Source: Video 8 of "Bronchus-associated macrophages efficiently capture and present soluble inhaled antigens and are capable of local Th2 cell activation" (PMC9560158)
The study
The authors use two-photon microscopy of thick, living mouse lung slices, together with flow cytometry, to compare macrophages and dendritic cells (DCs) near the bronchial airways: where they sit, what inhaled material they take up and how they move.

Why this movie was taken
It is part of the work on how these cells behave in relation to lymphatic vessels after an inflammatory stimulus. The mouse was given LPS into the nose 2 h before the lung was removed; slices were kept in warm, oxygenated medium and several were imaged over some hours before this recording. Green: CD11c-YFP, bright in DCs. Red: Prox1-tdTomato, marking lymphatic vessels. Blue: collagen, seen by second harmonic generation without a stain. Single panel, rendered from a 58 µm z-stack. The clock is hh:mm:ss and runs from 00:00:00 to 00:30:00; stacks in this study were taken every 30 s. Scale bar 40 µm.

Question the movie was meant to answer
How do CD11c-YFP-bright cells behave in and around a lymphatic vessel in the lung after LPS, and where are they relative to the vessel over time?

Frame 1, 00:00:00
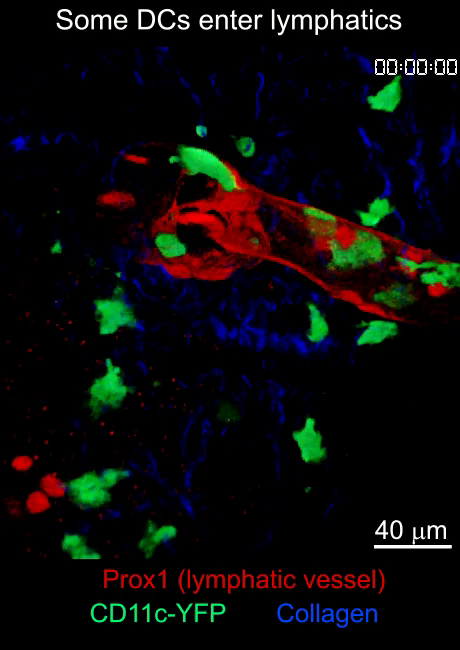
A lymphatic vessel drains this piece of lung, and dendritic cells (DCs) may use it as their way out. Prox1-tdTomato marks its endothelial cells, which form a thin-walled tube with a broad, irregular, possibly blind-ended or branching part and a narrower trunk. From other work, DCs that sense LPS mature and raise CCR7, then follow CCL21 made by lymphatic endothelium. They squeeze through gaps between endothelial cells and crawl inside the vessel until lymph flow carries them to the draining node. An excised slice probably has little or no lymph flow, so directed travel here would have to come mostly from crawling.

Some hours after LPS, CD11c-YFP-bright cells already occupy several positions. Many are scattered through the collagen-containing tissue with short, blunt protrusions, as motile or probing DCs have. Two sit just outside the trunk wall, and one is stretched along the wall of the broad end. Several more lie within the trunk's outline, their YFP dimmer and mixed with Prox1 signal. They are probably in the lumen, although in a projected 58 µm stack they could lie above or below it. One frame cannot show entry; the recording will test whether cells cross the wall, crawl within the vessel or stay put.

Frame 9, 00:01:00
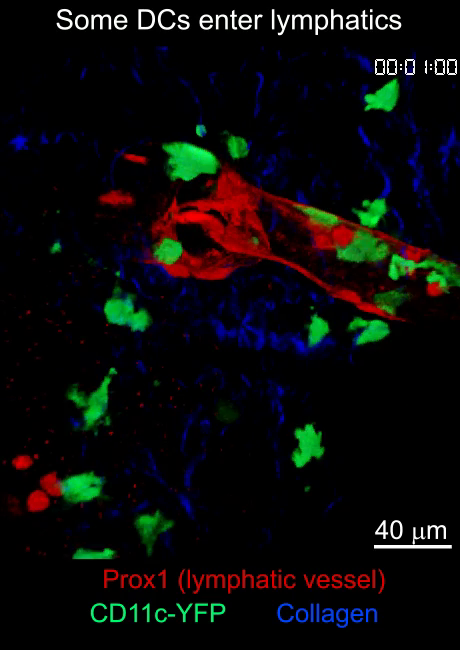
The DCs are crawling actively, but not yet in a common direction. The cell stretched along the wall of the broad end has let go on its trunk side: its rear pulled in by roughly 10 µm, mostly in the second half of the minute, while its opposite edge spread into a wide, ruffled front. This fits amoeboid crawling, with actin pushing the front and myosin contraction probably drawing in the rear. It is moving away from the trunk, and the frames do not show whether it lies inside or outside the broad end.

In the tissue, one DC pushes lobes toward the vessel, its neighbour branches the other way, and a third withdraws its protrusion. Collagen and the vessel hold still, so this is cell movement rather than slice drift. Any chemokine gradient does not align these cells over one minute.

Cells within the trunk's outline also change shape, and one extends branches along it, but stay within it. No cell clearly crosses the wall.

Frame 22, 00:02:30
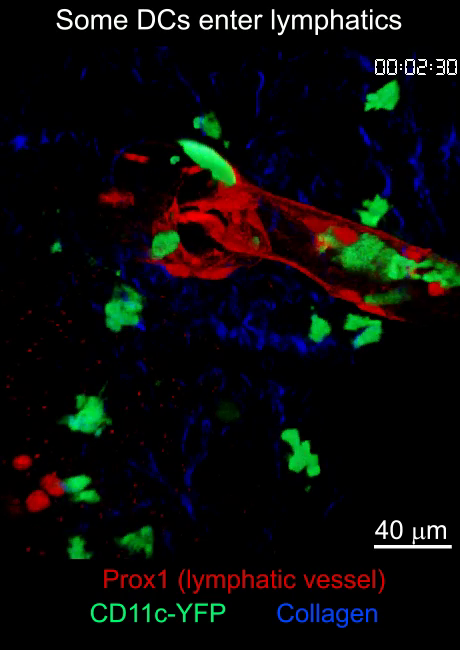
The DC at the broad end has reversed, so the earlier reading that it was leaving the trunk described only a brief excursion. Its wide ruffled front collapsed, uncovering a small YFP-positive body that already lay beside it at 00:00:00, and its other end advanced roughly 10 µm toward the trunk. It is now a narrow crescent whose smooth outer edge fits the curve of the wall, with Prox1 signal rimming its tip. That shape suggests it is confined against the endothelium, probably on its inner face, but the projection cannot prove it is in the lumen.

Within the trunk's outline, a flattened DC came off the wall by 00:01:30 and spread toward the middle. It then shrank to a dim, speckled patch mixed with Prox1 signal, while the neighbouring DC brightened and joined those further along. It may have slid beneath other cells.

Outside, one DC crawled nearly 20 µm away from the vessel wall, while the pair beside the trunk only reshaped. Direction still varies between cells, and no wall crossing is clear.

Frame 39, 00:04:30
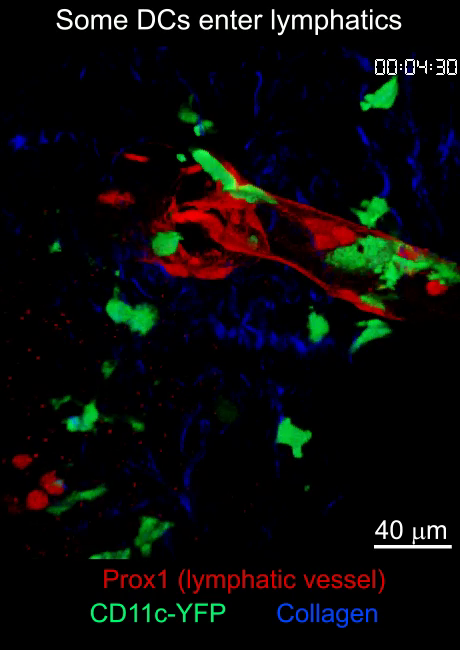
The DC at the broad end is now pushing into the lymphatic trunk, the best candidate for vessel entry so far. Its leading tip started a thin process along the trunk wall by 00:03:00 and lengthened it to roughly 20 µm by 00:04:30, while its rear followed by only about 10 µm. The cell now has two lobes joined at a narrow, bent waist beside bright Prox1 signal. That shape fits a DC squeezing through a tight opening, its actin-driven front leading and its nucleus, the stiffest part, probably still behind. The waist weakens my earlier reading that the whole cell lay on the inner wall: it may instead be crossing the endothelium, or passing a constriction already inside. The projection cannot decide.

Within the trunk's outline, DCs keep spreading and branching without clear net travel. The pair outside reshapes but stays there, and a distant tissue DC extends thin processes sideways, so activation and proximity alone do not commit cells to entry.

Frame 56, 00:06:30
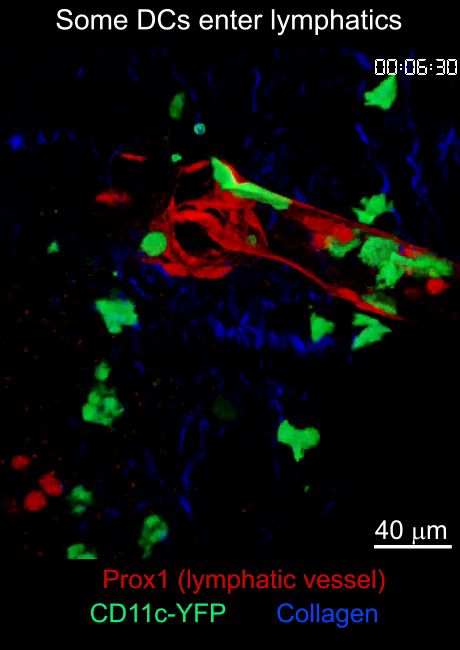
The DC at the broad end is passing its body through a narrow point that stays fixed while the cell moves. Its waist remains at the same bend of the Prox1-bright wall, but the lobe behind it shortens from roughly 26 to 17 µm as the lobe in the trunk lengthens and thickens. The rear and tip each advance about 10 µm along the trunk. A fixed waist favours a real opening or bend in the endothelium over a contraction travelling along the cell. The front is probably pulling or spreading by actin flow while myosin squeezes the rear, and the nucleus may be passing now, though it is unlabelled. Whether this is wall crossing or a tight spot inside the lumen remains open.

Deeper in the trunk, the broad DC sheet draws back and separates into a compact body and a smaller one overlapping Prox1 signal, without leaving the vessel outline. The DC on the broad end's far side rounds up, and the pair outside the trunk still does not enter.

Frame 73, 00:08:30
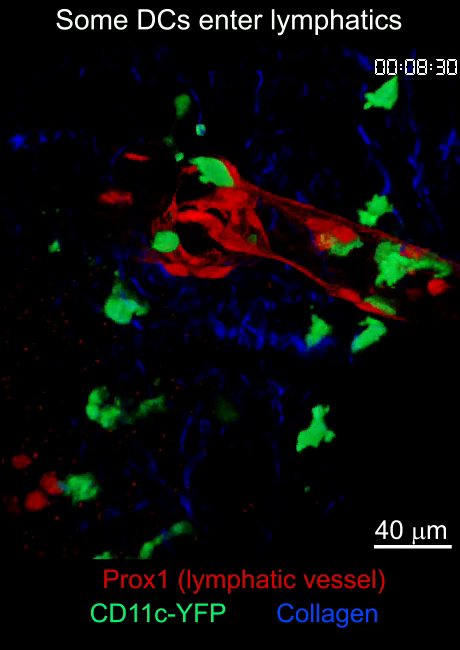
The DC at the broad end has reversed again, giving up its advance into the trunk. By 00:07:00 it bulged sideways from the wall into the broad end. Within the next 30 s its long trunk process was gone and the cell was a compact body over the bend, which then crawled back to the far tip. Its trunk-side edge withdrew about 30 µm in all. Such fast withdrawal suggests lost adhesion and actomyosin contraction, with a competing front taking over. While the body sat over the bend, its wall-facing edge stayed notched there and its free side bulged. The bend therefore presses on the cell from one side, which fits a ridge or the lip of an endothelial flap better than a tight ring. This looks like patrolling along the wall, not completed entry.

The DC on the opposite side moved about 6 µm inward, now overlapping the Prox1-positive wall, though depth is unresolved. DCs in the trunk reshape but stay. Among tissue DCs, one sends out a roughly 25 µm process sideways and another shifts about 10 µm, still without shared direction.

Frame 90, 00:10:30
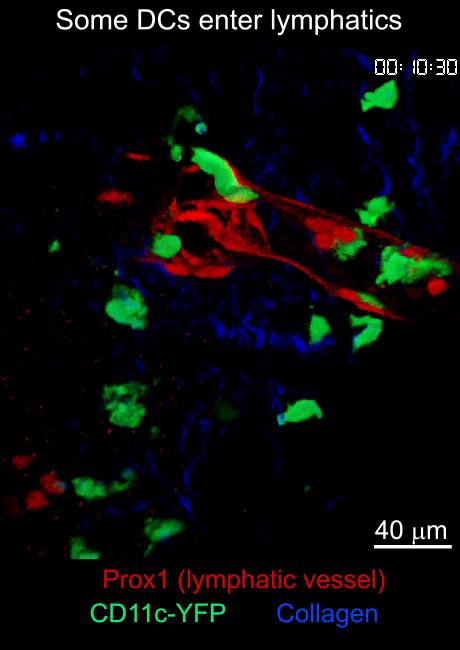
The DC at the broad end is trying the trunk again, about two minutes after giving it up. Its rear stays at the far tip while its front, after a slower start, slides along the Prox1-positive wall, mostly after 00:09:30. The cell stretches from roughly 26 to 42 µm, with a new lobe beyond the bend whose YFP mixes with Prox1 signal. A narrowing returns at the same bend, so a fixed feature there keeps shaping the cell, whether an opening, a fold or a ridge of endothelium. Actin probably drives the front while the rear stays adhered, so this is renewed probing, not yet entry.

Outside the broad end, the DC that had crawled away keeps a process of about 20 µm reaching back to the far tip, where it touches the first cell's rear in projection. Tissue DCs also keep choosing new fronts. One rounds up by 00:09:00, then extends sideways until its tip overlaps a collagen fibre, a possible foothold. Another draws its long process back into a ruffled body shifted that way. DCs within the trunk's outline reshape but stay, and the outside pair still does not enter.

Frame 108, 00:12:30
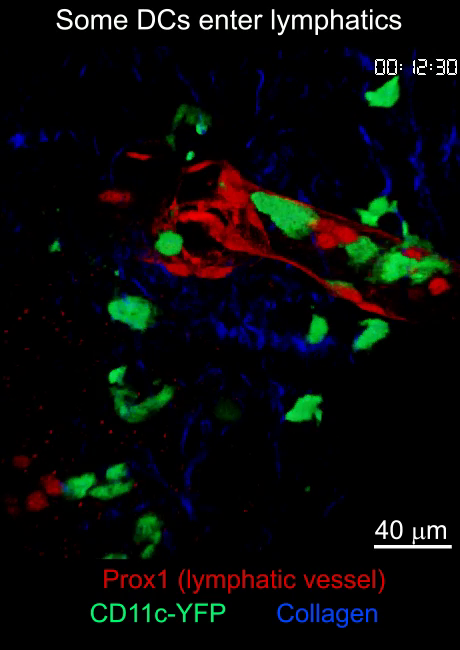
The DC at the broad end has now committed to the lymphatic trunk: its whole body lies within the vessel outline, so the renewed probing became real transit. Its rear released first and fastest, covering roughly 25 µm by 00:11:30, then about 15 µm more. The front kept ahead throughout, and the cell shortened into a smooth, thick body, leaving a small YFP fragment at the bend. This fits rear detachment and myosin contraction behind an actin-rich front.

A Prox1-positive arch lies behind it, slightly inward of where its rear had reached. The arch stands where it stood whenever the cell uncovered it before, so it is not a stretched wall springing back. A rear that overlay the arch and reached beyond it supports entry from outside, although faint Prox1 signal further out and the projection leave the boundary uncertain.

Other trunk DCs move both ways. One shifts about 8 µm down the vessel, while a dim DC on the lower wall crawls nearly 20 µm toward the broad end. At the upper wall, a spur extends outside the Prox1 line along a collagen fibre, probably from a trunk DC. Tissue DCs only reshape, one into a two-armed crescent, and the outside pair still does not enter.

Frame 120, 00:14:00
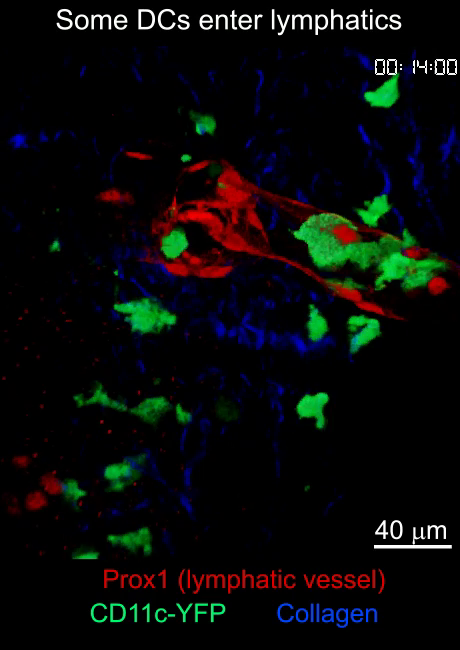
The DC that entered the trunk's outline keeps going instead of turning back, so this time it is travelling within the lymphatic. Its front first spread over rounded Prox1-positive bodies ahead, mixing YFP with Prox1 signal by 00:13:00. Its rear followed at a steady pace, about 28 µm in 90 s, and narrowed to a short tail. The cell now fans into the space between the trunk walls, covers one Prox1 body and merges in projection with the DC ahead. This fits a flattened cell crawling in the lumen around bulging endothelial cells, although a path over the vessel is not excluded. Other trunk DCs are not swept along, and the dim lower-wall DC holds its place, which argues for crawling over flow.

A dim YFP patch appears at the broad end near where this DC left, possibly a deeper cell arriving.

The spur along the collagen fibre outside the upper wall shortens by half, so it was a probe, not an exit. In the tissue, the two-armed DC pulls out sideways over more than 50 µm, unless two cells are separating. The DC below the broad end ruffles alongside the vessel, and the outside pair still does not enter.

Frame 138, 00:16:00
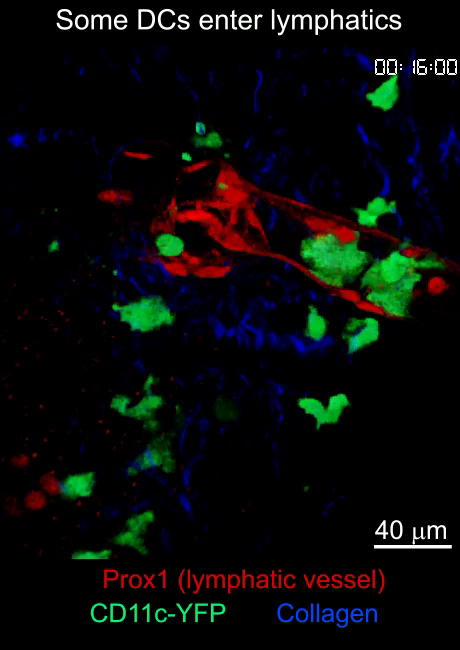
The DC that entered the trunk's outline has stopped travelling and spread in place, short of the DC ahead. Its rear advanced about 12 µm by 00:15:00, uncovering Prox1-positive endothelium, then the body broadened back by roughly 8 µm. By 00:15:30 a dark gap split the merged YFP into two bodies, probably the entrant behind and the earlier resident ahead, though they could have swapped while overlapped. The leading cell widened toward the lower wall. Both now lie largely between the Prox1-positive walls, and the entrant shifted around an endothelial body that stayed put. This supports luminal cells crawling and probing, with movement still not explained by steady lymph flow.

The dim YFP patch at the broad end vanished without becoming a cell, so my suggested arrival is unsupported. A DC outside that end crept about 8 µm closer without entering.

The long two-armed tissue DC pulled in its far arm by nearly 20 µm and branched toward the vessel, while another opened into a V. The DC pair outside the trunk remains there.

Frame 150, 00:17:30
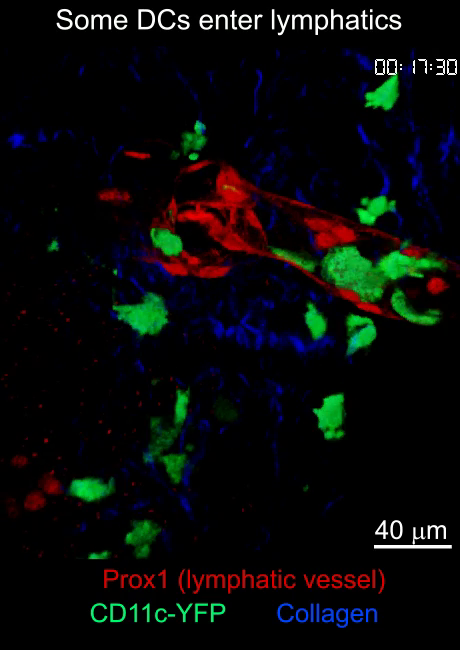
DCs in the lymphatic trunk are moving again, and in opposite directions. The entrant's rounded body moved about 13 µm further down the trunk, pressing against the earlier resident by 00:17:00. Meanwhile a thin YFP-positive streak emerged from beneath its rear and slid along the lower wall toward the broad end, reaching about 15 µm beyond the former rear edge. By 00:17:30 a dark gap nearly separated this roughly 25 µm streak from the body. Because it advanced into new space, it is not a stretched tail. It is most likely the dim lower-wall DC, which had already been crawling this way and disappeared under the entrant at about 00:16:00. This opposed movement again argues for active crawling over passive flow.

Ahead, the resident YFP mass opened into a branched part and a crescent along the lower wall, suggesting that it too contained more than one cell, though one deeply lobed DC could look similar.

The outside pair briefly bridged their gap at 00:16:30, then withdrew without entering. The V-shaped tissue DC folded into a compact body, so tissue cells are still probing.

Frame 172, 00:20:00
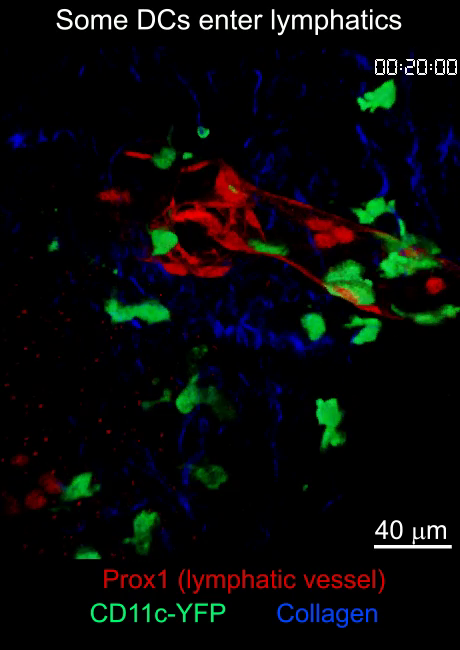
The DCs in the lymphatic trunk keep sorting themselves out by crawling, with no shared direction. The thin streak is now clearly detached and has slid about 14 µm further toward the broad end with only slight shortening, which strengthens the idea that it is a separate DC. The entrant briefly spread up to join the DC ahead by 00:19:00, then separated and contracted onto the lower wall, where its YFP overlaps the Prox1-positive endothelium. It is probably gripping or draping over the wall; the projection does not show whether it is starting to leave. The crescent cell flattens along the lower wall.

At the upper wall, YFP swells outside the Prox1 line from 00:18:00, and its spur again follows the collagen fibre toward a tissue DC, about 10 µm long by 00:20:00. Its base widens into the YFP on the wall, so a trunk DC reaching out through the endothelium is more likely than the tissue DC reaching in, though overlap in depth remains possible.

Outside the broad end, one DC crawls about 17 µm along the vessel, past small YFP-positive bodies that were there before. At the bend, the fragment left by the entrant has drawn out into a short streak. The pair beside the trunk still does not enter.

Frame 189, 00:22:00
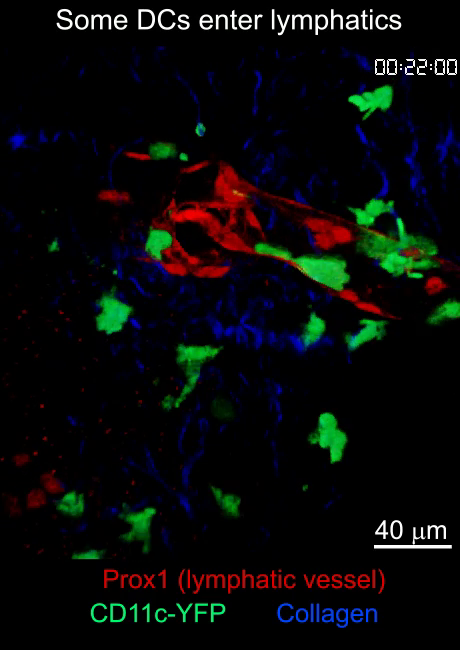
The entrant DC has turned around inside the lymphatic's outline and is crawling back toward the broad end. It flattened along the lower wall by 00:21:00, then its front slid about 16 µm back the way it came while its rear followed by about 13 µm, uncovering Prox1-positive endothelium that stayed in place. The body now sits on the inner side of the wall, so its earlier overlap was probably draping, not the start of an exit. Its tip nearly meets the thin streak, which has stopped advancing.

Meanwhile the crescent DC pulled in its rear by almost 20 µm, moving further down the trunk. Such opposite movements fit actin-driven crawling with repeated repolarisation better than lymph flow. At the upper wall, dim YFP widens on both sides of the Prox1 line while the spur stays on its collagen fibre. One DC may be straddling the endothelium there, or two may overlap in depth; no whole cell has crossed.

One tissue DC crawls about 18 µm toward the vessel behind a broad front, drawing its side arm into a tail, while another contracts away from the vessel. The outside pair still does not enter.

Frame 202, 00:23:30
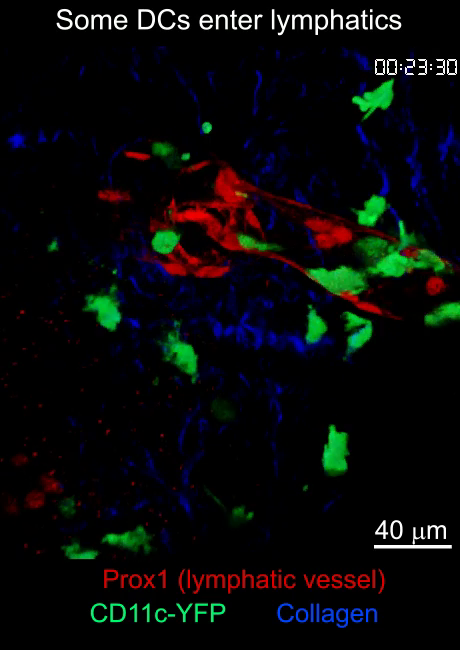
The entrant DC has repolarised again and is crawling further down the trunk, so its return toward the broad end was only a brief excursion. A lobe pushed ahead by 00:22:30, then its rear peeled along the wall and the cell advanced about 9 µm. The streak DC slid a similar distance the opposite way, toward the broad end, opening a wide gap between them. Repeated turns and simultaneous opposite travel again favour self-driven crawling along the endothelium over carriage by lymph.

At the upper wall, the tissue DC rounded up and lost contact with the spur, which stayed with the trunk DCs, so the spur belongs to a trunk-side cell. The YFP outside the wall halved in projected area while dim YFP inside gathered into a rounded body. A straddling DC may be drawing in, or two cells at different depths may be moving independently.

The DC at the broad end's tip rounded and shifted about 4 µm inward, overlapping Prox1 signal without clear entry. In the tissue, one DC retracted its tail by about 14 µm and sent fine processes toward the broad end, while another moved away. The outside pair reshapes but stays out.

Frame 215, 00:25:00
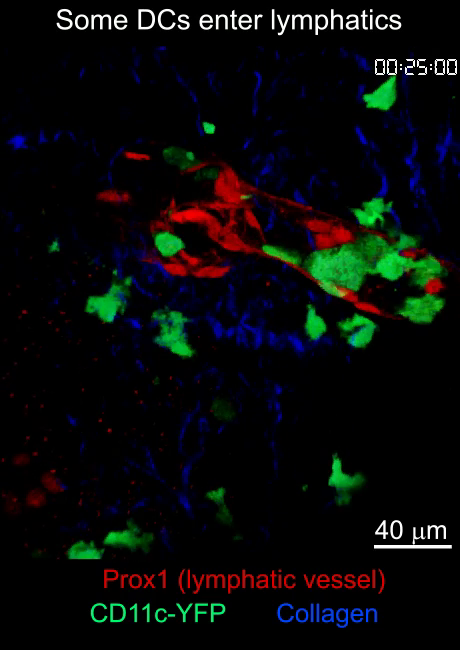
The DCs in the trunk are converging and bridging the vessel, each turning independently. The entrant peels off the lower wall by 00:24:00 and swells into a broad, speckled dome, doubling its reach across the trunk from about 14 to 27 µm until it merges in projection with the DCs ahead. The dim, mottled YFP fits a cell flattening into a thin sheet, probably by actin-driven spreading; a second cell rising from depth could add area. The streak DC has reversed and slid about 13 µm down the trunk, trailing the entrant, while the DC furthest along came back a similar distance. Such opposed reversals are hard to explain by flow.

At the upper wall, the spur on the collagen fibre pulls back from 00:24:00 and the YFP outside the wall keeps shrinking, so this was probably probing.

At the broad end's far side, the dim DC that had been crawling outside moves back toward the bend. By 00:25:00 a dim tongue of YFP appears beyond the Prox1-positive arch, possibly its first probe beneath the wall. Below the broad end, another DC draws its rear up about 13 µm toward the vessel, while one tissue DC crawls about 16 µm away. The outside pair stays out.

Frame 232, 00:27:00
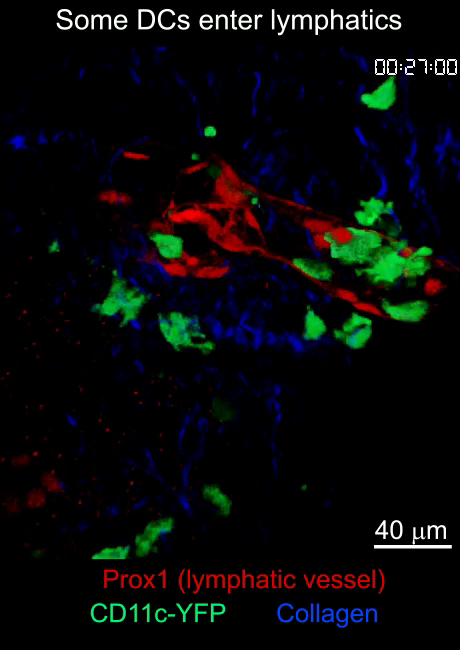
The entrant DC crosses the lymphatic from one wall to the other, which strengthens the case that it is inside the lumen. Its front reached the rounded Prox1-positive bodies on the opposite wall by 00:25:30, and it stretched between both walls until about 00:26:00. It then released the lower wall, drawing that edge in by about 17 µm, mostly in the last 30 s. It now folds around an endothelial body that has not moved. This order fits actin-driven spreading onto a new foothold, then rear detachment and myosin contraction. The streak DC follows about 15 µm down the trunk, while the lower-wall crescent DC slides back roughly 8 µm, again unlike passive flow.

A second DC is now entering at the broad end. At 00:26:30 the dim outside DC forms a chain of YFP that passes under the Prox1-positive arch and onto the bend the first entrant used. By 00:27:00 the outside body is gone; YFP lies behind the arch, dimly over the bend and just beyond it. Beside it, the YFP fragment left at the bend has grown a thin process into the trunk, so it may belong to another cell.

One distant tissue DC fades out by 00:26:30, probably crawling out of the imaged depth. The pair outside briefly bridges again without entering.

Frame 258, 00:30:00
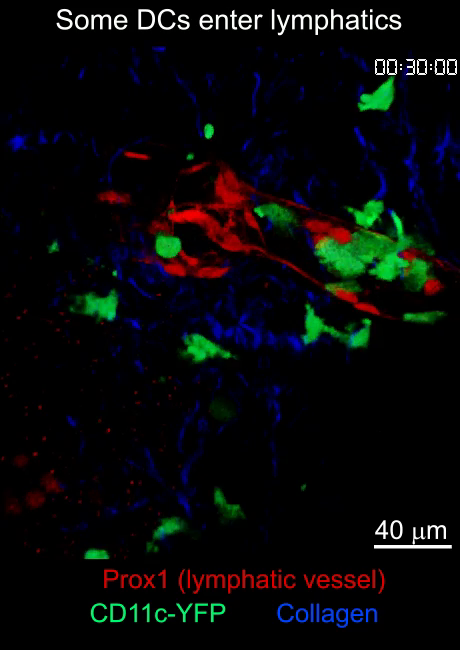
The second DC completes its passage into the lymphatic trunk, the most convincing entry of the recording. Its YFP streams past the Prox1-positive bend, dim where endothelium overlies it and brighter beyond, while a rounded rear part waits behind the arch. By 00:29:30 most of the cell lies in the trunk, and by 00:30:00 a body roughly 20 µm long is there and the rear patch is almost gone. From the outside position at 00:26:00 it covered about 50 µm in 4 min. Loss outside, then at the bend, then gain in the trunk fits one cell squeezing through, with actin leading and contraction probably bringing the rear. The small YFP body that had lingered at the bend is taken up in its outline, so it did not mark this cell's leading tip.

Resident DCs still do not drift together. The entrant stays on the upper wall and swells back toward the broad end, while the streak DC moves about 16 µm down the trunk and flattens over endothelium. The spur outside the upper wall extends again along the same collagen fibre, to about 14 µm.

The DC at the broad end's tip rounds up, probably pausing. The outside pair bridges again without entering. Over 30 minutes, then, entry looks selective, and movement within the vessel is mostly back-and-forth crawling.

